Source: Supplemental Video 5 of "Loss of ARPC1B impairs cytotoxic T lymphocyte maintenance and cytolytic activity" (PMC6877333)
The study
The authors ask what the Arp2/3 complex, which nucleates branched actin filaments, does in CD8 cytotoxic T lymphocytes (CTLs). They use mouse CTLs treated with an Arp2/3 inhibitor and human CTLs from patients lacking the ARPC1B subunit, and examine migration, contact with target cells and killing.

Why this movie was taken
It is the healthy-donor control for a matching movie of a patient CTL. The human CTL expresses mApple-Lifeact (red), which labels F-actin. The targets are P815 cells expressing farnesylated TagBFP2 (blue), pre-incubated with anti-CD3 antibody so that the CTL recognises them, and plated on ICAM-1-coated glass. No drug is added. Live spinning-disk confocal imaging at 37°C with a 60x objective; z-stacks were acquired, and the related figure shows a single confocal slice. Single panel, one frame every 12 s, stated duration 26 min. No clock or scale bar is visible in the frames supplied.

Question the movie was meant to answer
How do the shape and F-actin distribution of a healthy-donor CTL behave over time in the presence of target cells, and how does any contact between them develop?

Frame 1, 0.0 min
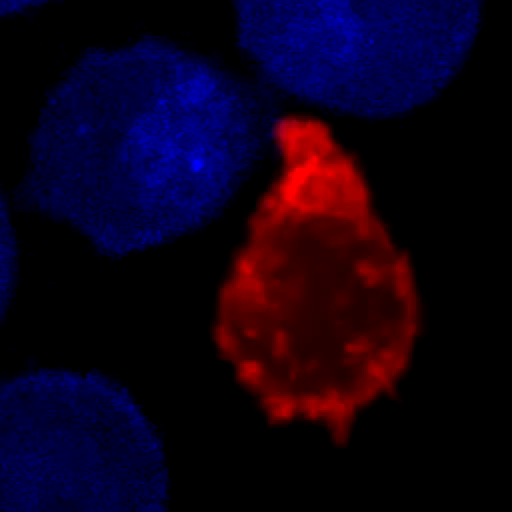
A human CTL finds targets by crawling, pushing its membrane forward with actin branched by the Arp2/3 complex. When its T cell receptor is engaged, here by anti-CD3 held on the P815 surface, the cell should stop and spread against the target. In CTLs generally, F-actin first builds up across this synapse, then clears from its centre to the rim as the centrosome and lytic granules move up. ICAM-1 on the glass gives the integrin LFA-1 a foothold for crawling. This donor cell has intact ARPC1B, so it sets the normal standard for searching and attachment against which the patient's cell can be judged.

At the start the CTL is already polarised but has formed no broad synapse. Lifeact is concentrated in a tapered end that reaches into the gap between two P815 cells, nearly touching them, while the wide body holds a dim region, probably the nucleus, enclosed by a thin cortex with F-actin patches and short spikes. The tapered end is probably a protrusion probing the targets, but one frame cannot exclude a trailing uropod; its next movement should decide. No target is flattened or indented against the CTL, so any contact is at most a small touch at the tip.

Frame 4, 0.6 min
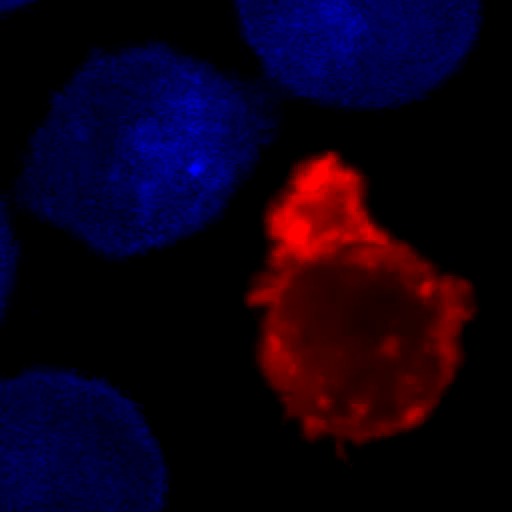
The CTL draws back from the gap between the two P815 cells instead of attaching, so any touch there was too brief or too weak to start a synapse. Its F-actin-rich tip withdraws and the body shifts sideways away from the nearer target, steadily across all the frames. Neither target flattens or spreads against it. This weakens the earlier reading of the tapered end as an advancing probe: it now behaves either as a retracting protrusion or as a uropod, and no broad lamellipodium at the opposite side yet settles which.

The tapered end shortens and broadens, with Lifeact gathering in bright ridges around a dimmer core, while a neck sets it off from the rounder body. Probably myosin II contraction pulls the end in as its actin is remodelled. A small F-actin-containing bulge and a lateral spike appear on opposite flanks of the body, showing that the cortex can rebuild protrusions within tens of seconds, as searching requires.

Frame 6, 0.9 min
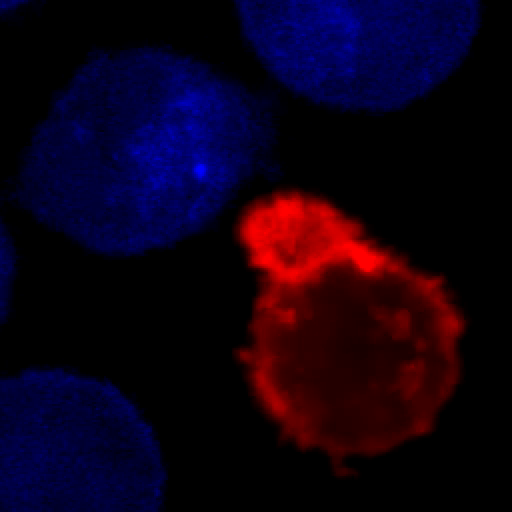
The CTL swings its F-actin-rich end toward the nearer P815 cell instead of simply withdrawing it. The end first rounds up, then broadens sideways into a cap whose flank comes close to the target, though a thin gap remains and the target is not flattened, so no synapse is established. This turn revises the earlier picture of steady movement away. A broad, rapidly reshaped cap fits a reorienting pseudopod, probably sustained by Arp2/3-branched actin, better than a passive tail. The body has not followed it forward, however, so the uropod reading is not excluded.

Lifeact also strengthens along the base of the cap, ending in a dense patch at one side of the neck. This band may be contractile actomyosin separating the cap from the body with its probable nucleus, but Lifeact cannot show myosin. Meanwhile the flank bulge is resorbed and the lateral spike shortens, while a fine process persists at the opposite pole, perhaps a retraction fibre.

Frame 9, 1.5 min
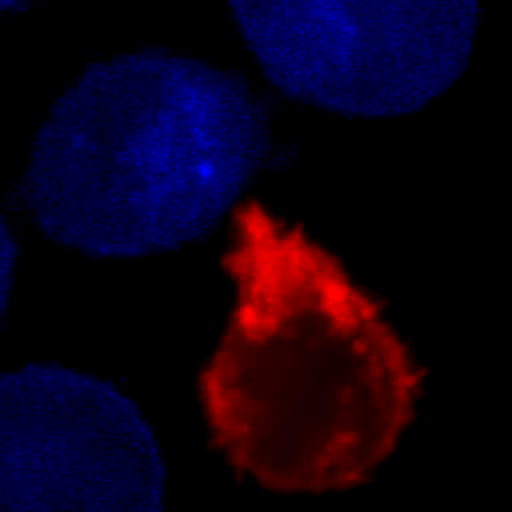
The CTL sends a new, narrow protrusion from its cap to the edge of the nearer P815 cell, while its body swings round beneath it. Lifeact first condenses at the cap corner facing the target. A fainter lobe then extends from that focus and sharpens into a tip that almost touches the target. Such local growth probably reflects new actin assembly, and supports the probing reading of this end. Over the last 12 s the body shifts markedly sideways while the tip barely moves, so the tip may be lightly tethered to the target or to ICAM-1 on the glass. A tethered uropod would look similar, because the body still lies slightly farther from the target than before.

The neck also opens into a smooth taper. The basal F-actin band breaks into dense patches on either shoulder, with the dim, probably nuclear, region between them, as if a constriction had relaxed. With no flattened interface or target deformation, this is at most a point contact, not a synapse.

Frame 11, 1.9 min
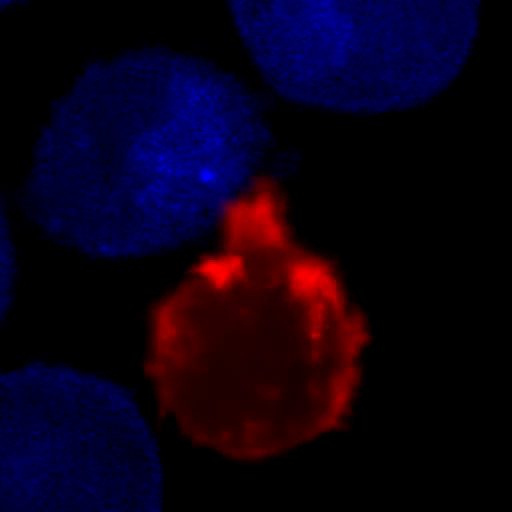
The CTL now commits its body toward the nearer P815 cell and turns a point touch into a short side-on contact. Its protrusion advances along the target's edge, mostly in the first 12 s, then slows and changes from a pointed tip to a blunt column lying against the target. The body follows in the same direction, which favours a leading pseudopod and makes the uropod reading of earlier notes unlikely. Adhesion at the tip, perhaps through LFA-1 or the T cell receptor binding anti-CD3, probably lets contraction pull the body up behind it.

Lifeact separates into dense patches on both shoulders, and the one nearer the target juts out as a small spike toward its underside, perhaps a second probe. Between them the dim interior extends to the protrusion's base, so cytoplasm or the nucleus may be moving forward through an opening in the cortical actin. This gap lies behind the contact, so it is not synaptic actin clearance. The target remains undeformed and the contact narrow: early attachment, not yet a spread synapse.

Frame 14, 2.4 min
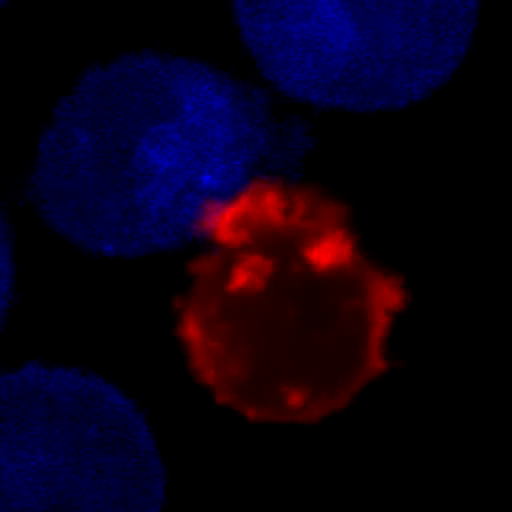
The CTL widens its foothold on the P815 cell and pulls its body up behind it, so the attachment holds and grows. The column barely lengthens. Instead, it first sends a small foot onto the target's edge; then, mostly in the last 12 s, the notch between column and far shoulder fills with a ruffled, Lifeact-rich cap. The cap's speed and folds suggest branched-actin-driven spreading, as expected with intact ARPC1B. The body meanwhile advances and shortens the neck, but also slides sideways along the target.

The foot's Lifeact overlaps the target's signal, so it may press into or ride over the membrane, though axial blur could contribute. Much of the cap still faces open space, and the target is not clearly flattened: this is a widening contact, not a mature synapse.

The near-shoulder spike, earlier called a possible second probe, is better read as a transient cortical fold: its dense F-actin now lies inside the outline. Beyond the cap, the P815 cell extends a faint bulge, cause unclear.

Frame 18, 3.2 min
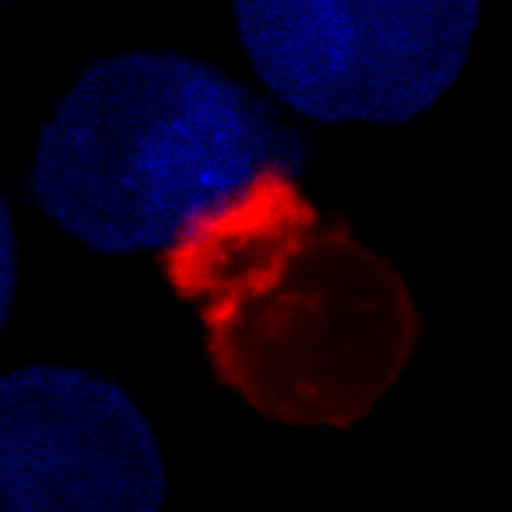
The CTL turns its widening attachment into a broad, actin-rich interface, the first contact here that looks like an early immune synapse. Lifeact intensifies where the foot met the P815 cell, then spreads both ways along the target, which now looks flatter there. Meanwhile the part of the cap facing open space dims and collapses to a thin remnant by 3.0 min. Receptor and LFA-1 engagement probably stabilise Arp2/3-branched actin at the target, while unengaged ruffles disassemble.

The shoulder patches break up and give way to a rear wall joined to the interface band, enclosing a dim core. That core lies behind the band, where Lifeact remains continuous, so synaptic actin clearance has not begun. The body rounds up and its far cortex weakens, consistent with polarisation toward the target, though a focal shift could contribute. It also pivots sideways rather than advancing.

Inside it, a faint Lifeact focus with a thin tail moves from the far flank toward the contact side; its identity is uncertain, perhaps a membrane fold or organelle-associated actin.

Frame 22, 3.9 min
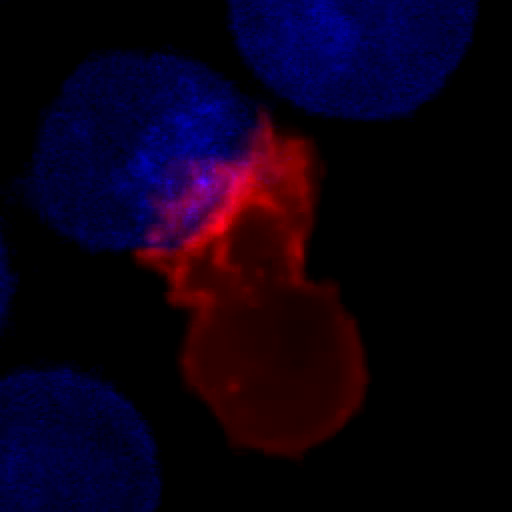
The CTL spreads its contact along and apparently over the P815 cell, an early synapse still expanding. From 3.4 min patchy Lifeact overlaps more of the target, and a thin lobe pushes along its flank into the site of the former faint bulge, tipped by a spike from 3.7 min. Arp2/3-branched actin probably drives this sheet. The CTL may be wrapping over or under the target, though axial blur could exaggerate the overlap.

Meanwhile the thick interface band thins to a narrow line, perhaps as its F-actin is redistributed or disassembled. It remains continuous, and the paler stripe beside it is too ambiguous to call central clearance.

The rear wall fragments, opening the dim core to the body, so cytoplasm or organelles could now pass through. Yet the body swings sideways and away, stretching the neck while the contact holds, which implies firm adhesion. The internal Lifeact patch also drifts rearward and shrinks, so the earlier note's movement toward the contact was not sustained.

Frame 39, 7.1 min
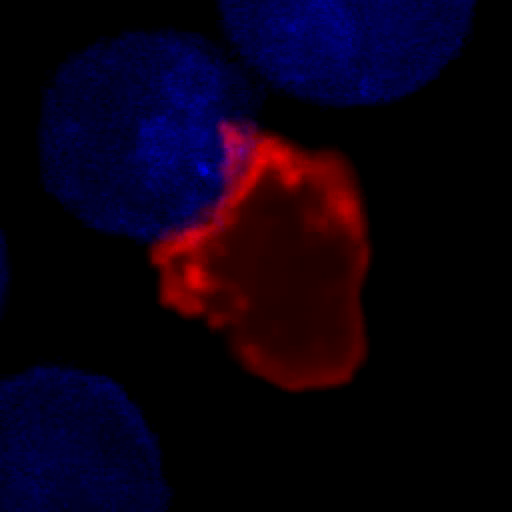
The CTL consolidates its attachment by hauling its body up to the P815 cell, turning a stretched, necked cell into a compact wedge with its broad side on the target. The rear pole drifts back until 4.5 min, then advances, fastest at the end; the neck widens and is almost gone by 6.5 min. The dim core now runs from the rear to the interface, so cytoplasm and probably the nucleus have moved forward. Actomyosin contraction against a firm adhesion probably drives this, although myosin is not labelled.

The Lifeact overlap across the target mostly withdraws by 4.5 min and returns only as two smaller pulses, near 5.1 and 6.7 min, so the earlier possible wrapping was transient. The interface band thickens again, peaking near 6.5 min; by 7.1 min its middle has thinned until it is no brighter than its ends, a possible start of central actin clearance that needs to persist. The target looks flattened or slightly indented there.

The unattached cortex keeps remodelling: a small bulge swells from the flank below the neck between about 4.9 and 6.0 min and is resorbed, the near shoulder folds into ruffles, and the far one swells as a dim, thin-walled lobe, perhaps bleb-like, before regaining dense F-actin.

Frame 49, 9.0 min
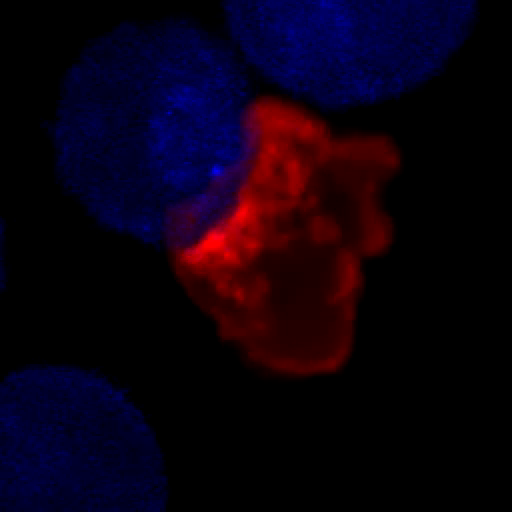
The CTL reinforces its synapse rather than clearing it. The interface band, thin at mid-contact at 7.1 min, becomes a thick continuous Lifeact band by 8.0 min, so the possible central clearance in the last note did not persist. From 8.0 to 8.6 min a Lifeact-containing sheet again overlaps the P815 edge, then mostly fades by 9.0 min. This probably reflects another short-lived Arp2/3-driven lamella over or under the target, though axial blur may add to it. The band beside it stays in place and the interface curves around the target, so adhesion outlasts the protrusions.

Between 8.6 and 9.0 min a patchy F-actin mesh replaces the dim core behind the interface, leaving the core mainly toward the rear. Cortical actin may have spread inward or the nucleus shifted back, but so abrupt a change could also be a different optical level through the ruffled contact. Meanwhile the near shoulder's ruffles smooth into a tapered flank, while the far shoulder throws out dim, thin-walled lobes away from the target, perhaps blebs or unanchored ruffles.

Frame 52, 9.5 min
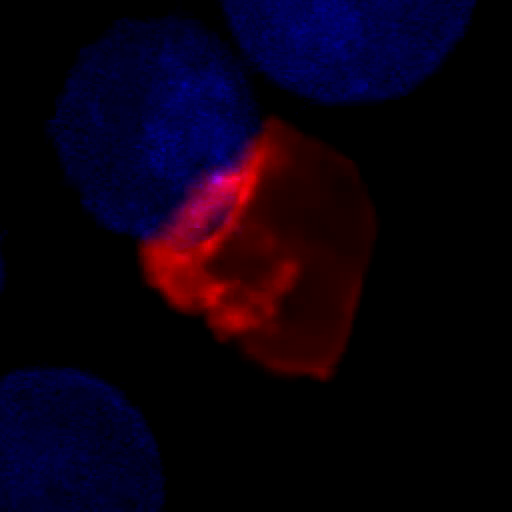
The CTL polarises its F-actin toward the contact, leaving much of the body actin-poor. The mesh behind the interface thins on the far-shoulder side, mostly between 9.2 and 9.4 min, while dense Lifeact remains in a sharp line along the P815 cell and in a mass at the near shoulder, which bulges beyond the target's edge. The far-shoulder lobes merge into a smooth, thin-walled flank. Ruffle disassembly away from the engaged membrane could explain this, though a focal shift may contribute.

From 9.4 min, Lifeact overlapping the target strengthens and, with the interface line, encloses a dim lens by 9.5 min. This may be an obliquely viewed actin ring, and so the start of central clearance, but a lamella folded over the target could also leave such a pocket. It must persist to count.

The near-shoulder mesh also opens into a loop around a dim pocket, perhaps a ruffle or an organelle pressing there; granules and the centrosome are unlabelled.

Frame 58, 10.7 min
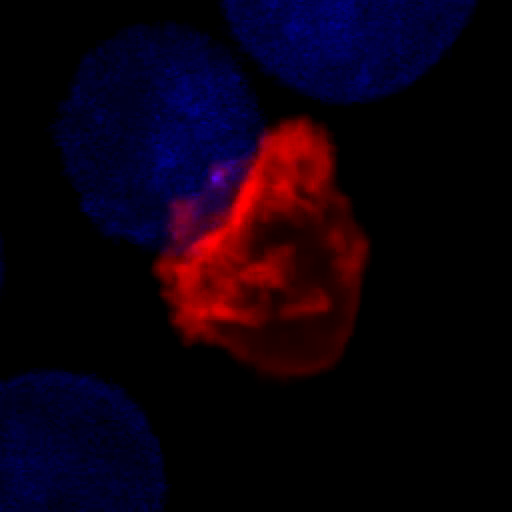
The CTL throws another F-actin sheet over the P815 edge, then withdraws it and rebuilds actin within its own body, while the synapse holds. From 9.5 to 10.1 min the Lifeact overlap broadens and extends toward the far-shoulder end, filling the dim lens, so the clearance suggested in the last note did not persist. The overlap then shrinks to faint remnants by 10.7 min. It follows the sheet that peaked near 8.4 min by about 1.6 min and covers a little more of the target. Meanwhile the interface line, thin until 9.9 min, thickens into a dense continuous band, perhaps because actin is newly assembled there or the sheet folds back into it.

Separate F-actin patches appear inside the actin-poor body from 9.9 min, enlarge and join into a mesh by 10.5 min. They are probably ruffles on the upper or lower surface, although a slight focal change could bring that cortex into view. The far shoulder, thin-walled before, refills with F-actin and by 10.7 min pushes out a blunt lobe beside the target, showing rapid, probably Arp2/3-driven, renewal. The angular rear rounds off, perhaps as a rear attachment releases.

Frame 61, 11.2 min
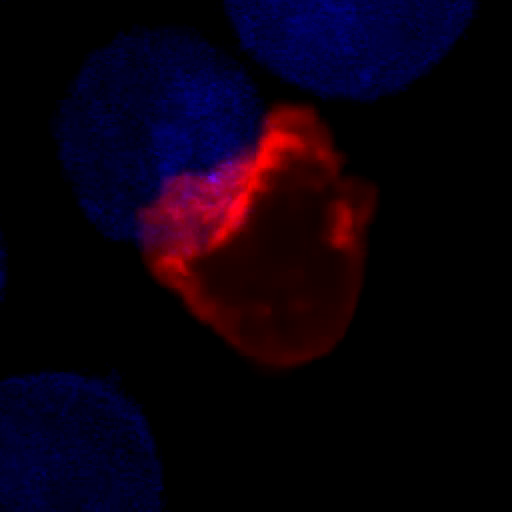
The CTL shifts F-actin from its body back to the target side, sending out a new and denser sheet while its synapse holds. Lifeact spreads steadily over the P815 edge as a textured layer, probably an Arp2/3-branched lamella over or under the target. The body mesh fades in place, mostly by 11.0 min, and the near shoulder loses its ruffles and tapers. Sheet and body mesh have alternated since about 9.0 min, so they may draw on the same nucleators, activators or actin. The neighbouring P815 cells stay steady, so a shift of the whole focal plane is unlikely, though the CTL itself could tilt.

The actin-poor interior now reaches the interface. The Lifeact line thins toward the near shoulder and is interrupted there at 11.2 min. This off-centre gap could begin local clearance, but must persist, and the sheet shows no cleared centre. Access for granules is possible, yet they are unlabelled.

The far-shoulder lobe dims above a dense hook continuous with the interface, while a compact F-actin patch, clear from 11.0 min, lies inside a faint flank bulge, perhaps cortex left behind a bleb.

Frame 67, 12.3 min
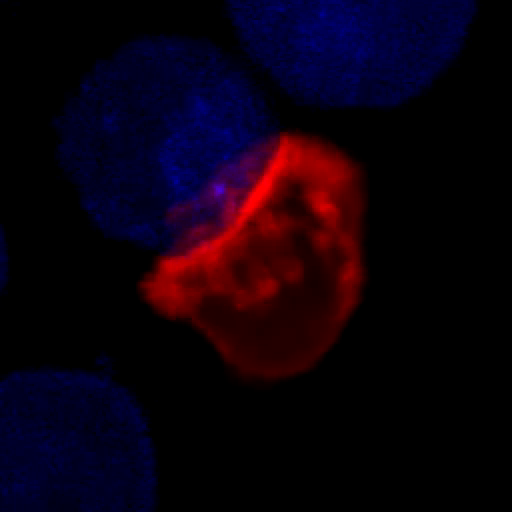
The CTL withdraws this sheet and rebuilds a continuous actin front, so the synapse renews itself rather than settling into a cleared state. Until 11.8 min the sheet extends toward the far shoulder while the interface line shortens and dims; by 12.3 min it has shrunk to about a quarter of its peak area. The line then recovers and spans the flattened contact by 12.3 min, closing the off-centre gap noted earlier. Between 11.8 and 12.0 min the Lifeact over the P815 cell surrounds a dim pocket, resembling a cleared actin ring seen obliquely, but it fades with the sheet, so this was at most transient clearance.

Behind the contact, an F-actin patch grows from 11.4 min, opens into a ring, then merges into a mesh by 12.3 min. It may be a cup-shaped surface ruffle or actin around an organelle. The body thus starts to regain F-actin just before the sheet peaks, so the two alternate with some overlap rather than as a strict switch. Both shoulders refill late, probably through Arp2/3-driven assembly, the far one as a broad, smooth cap.

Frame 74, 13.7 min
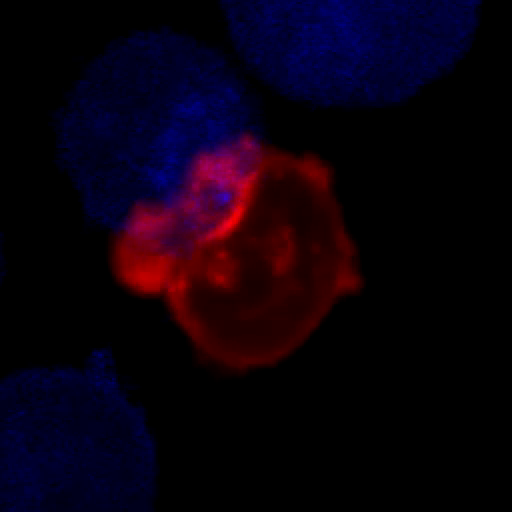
The CTL swaps unanchored protrusion for another actin sheet over the P815 cell, so its contact becomes more cup-like. Until 12.7 min the far shoulder juts away from the target. By 13.1 min that lobe has collapsed, leaving an actin-poor flank, while Lifeact intensifies along the interface and over the target; the sheet is widest at about 13.5 min, some 1.7 min after the last one. Ruffle disassembly may free actin and Arp2/3 for the engaged membrane, though so abrupt a switch could include the CTL tilting through the optical slice.

From 13.3 min the interface line shortens from both ends and curves around the target. The sheet resolves into two F-actin-rich lobes flanking a dimmer zone, traceable since 13.1 min. This resembles an obliquely viewed ring and is the best candidate yet for clearance, but separate lamellae could also leave such a gap.

The near shoulder rounds into a dense bulge hugging the target. The bright TagBFP2 spot now within the contact can be followed back, frame by frame, to the target's interior before the cells touched, so it is the target's own structure, perhaps an endosome or membrane fold, and not membrane pinched by the CTL. The target shows no sign of death.

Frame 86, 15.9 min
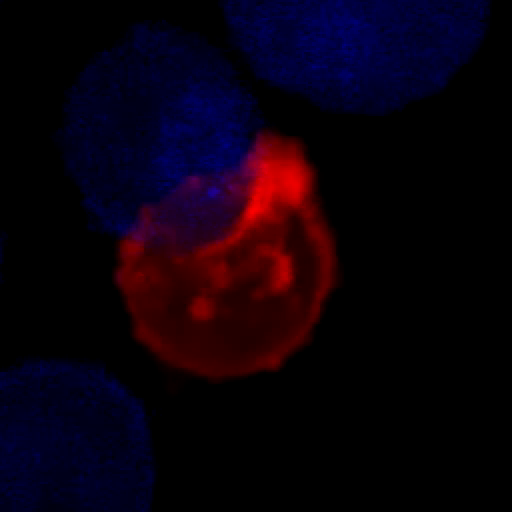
The CTL opens its clearest actin-poor zone yet within the synapse, with F-actin gathered round it. The two-lobed sheet of the last note shrinks by 14.4 min, then another pulse spreads, widest near 15.3 min. A dim pocket opens beside the interface at 14.8 min, and Lifeact encircles most of it by 15.5 min. By 15.9 min the ring fades over the P815 cell, but the zone stays dim and dense F-actin accumulates at the far shoulder. Lifeact in the pocket matches the CTL's dim interior, whereas the uncovered target has none, so CTL cytoplasm poor in F-actin probably overlies the target there. This strengthens the case for clearance towards the synapse rim, although axial blur from a folded lamella could look similar. Granule access is possible, but granules are unlabelled.

The CTL also absorbs its bulging near shoulder and rounds up as the interface becomes a curved cup around the target, probably through adhesion and cortical contraction. Discrete F-actin patches, one ring-like by 15.2 min and later a crescent, persist inside the body. They may be surface ruffles or actin around vesicles. The target still shows no clear sign of death.

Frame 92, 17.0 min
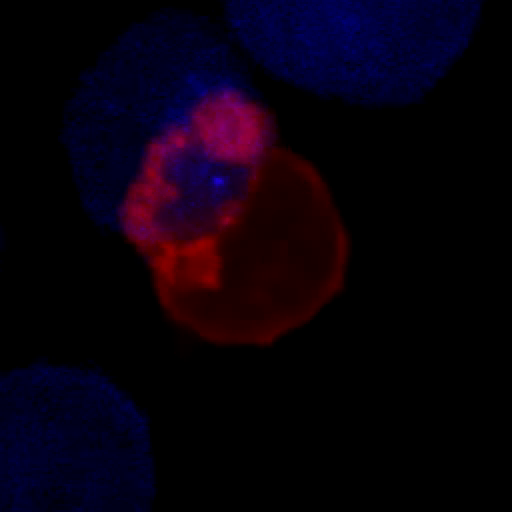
The CTL moves most of its F-actin into a ring over the P815 cell, the strongest evidence yet that its synapse has an actin-poor centre. The zone noted at 15.9 min persists. From 16.3 min Lifeact thickens along its target-side margin, and by 16.6-16.8 min a broad, textured ring surrounds it, with a large lobe at the far-shoulder end by 17.0 min. The TagBFP2 spot lies inside. Within the ring Lifeact again matches the CTL's dim interior, as expected if a tilted synapse is seen partly face-on with F-actin at its rim. Arp2/3-branched actin probably builds the outer sheet, but blur from a lamella cupping a target bulge could look similar.

Actin elsewhere falls in sequence: the internal patches fade by 16.3 min, the far-shoulder mass thins to a short interface band by 16.6 min, and that band is nearly gone by 17.0 min. A mesh at the near shoulder condenses instead. The rear advances and the actin-poor body now abuts the contact. This could give organelles access, though granules and centrosome are unlabelled. The gradual change and the steady outlines of neighbouring P815 cells make a focal shift alone unlikely. The target shows no clear sign of death.

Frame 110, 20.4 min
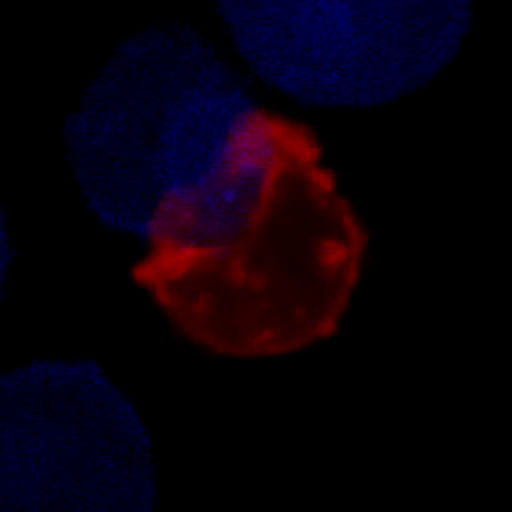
The CTL wraps its contact around a bulge of the P815 cell, making a deep cup held by F-actin-rich shoulders. By 17.6 min the ring over the target fades and a thick interface band returns, so the clearance at 17.0 min lasted under a minute; a mesh backs the band at 18.1 min. Another sheet spreads, widest near 18.3 min, then recedes to the edges by 19.3 min as the band narrows into a smooth arc around the bulge. Arp2/3-driven assembly probably rebuilds the band, while adhesion and contraction shape the cup.

At 19.3 min Lifeact within the bulge fades to almost nothing away from the arc, so here the cup encloses target itself. At 17.0 min the zone still carried CTL-level Lifeact, so an oblique actin-poor centre remains the likelier reading there. From 20.0 to 20.4 min, with small sheets at both edges, the arc itself dims between dense shoulders, a more direct sign of central clearance, but it must persist.

A flank protrusion appears at 18.3 min and is gone by 19.8 min, while internal F-actin patches swell and shrink. One TagBFP2 speck moves within the CTL from about 18.0 to 19.1 min, clearest at 18.5 min; it could be acquired target membrane (trogocytosis), but its origin is not seen. The target shows no clear sign of death.

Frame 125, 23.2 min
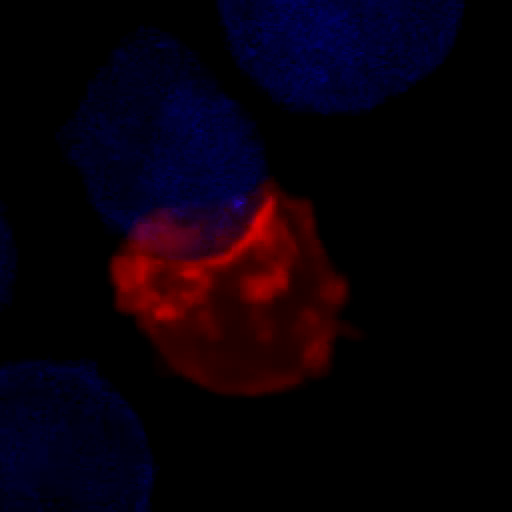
The CTL rebuilds the actin front across its synapse, then slides partly off the P815 cell's flank without letting go. At 20.9 min dense Lifeact fills the far-shoulder side of the dimmed arc, leaving a gap beside it. This closes by 21.3 min and the band stays continuous, so the possible clearance at 20.4 min lasted only tens of seconds. Local Arp2/3-driven assembly could do this, perhaps with actin folded back from the shrinking sheet over the target.

At 21.7-22.3 min the far shoulder pushes into the gap beside the second P815 cell, then retracts rapidly by 22.8 min without establishing attachment there. The body shifts away while the engaged target becomes more tapered, its bulge still seated in the actin cup. This suggests pulling through firm adhesion, although the target may be changing shape itself.

The near shoulder refills with a looped F-actin mesh from 22.8 min, while a small sheet returns over the target. The target shows no clear sign of death.

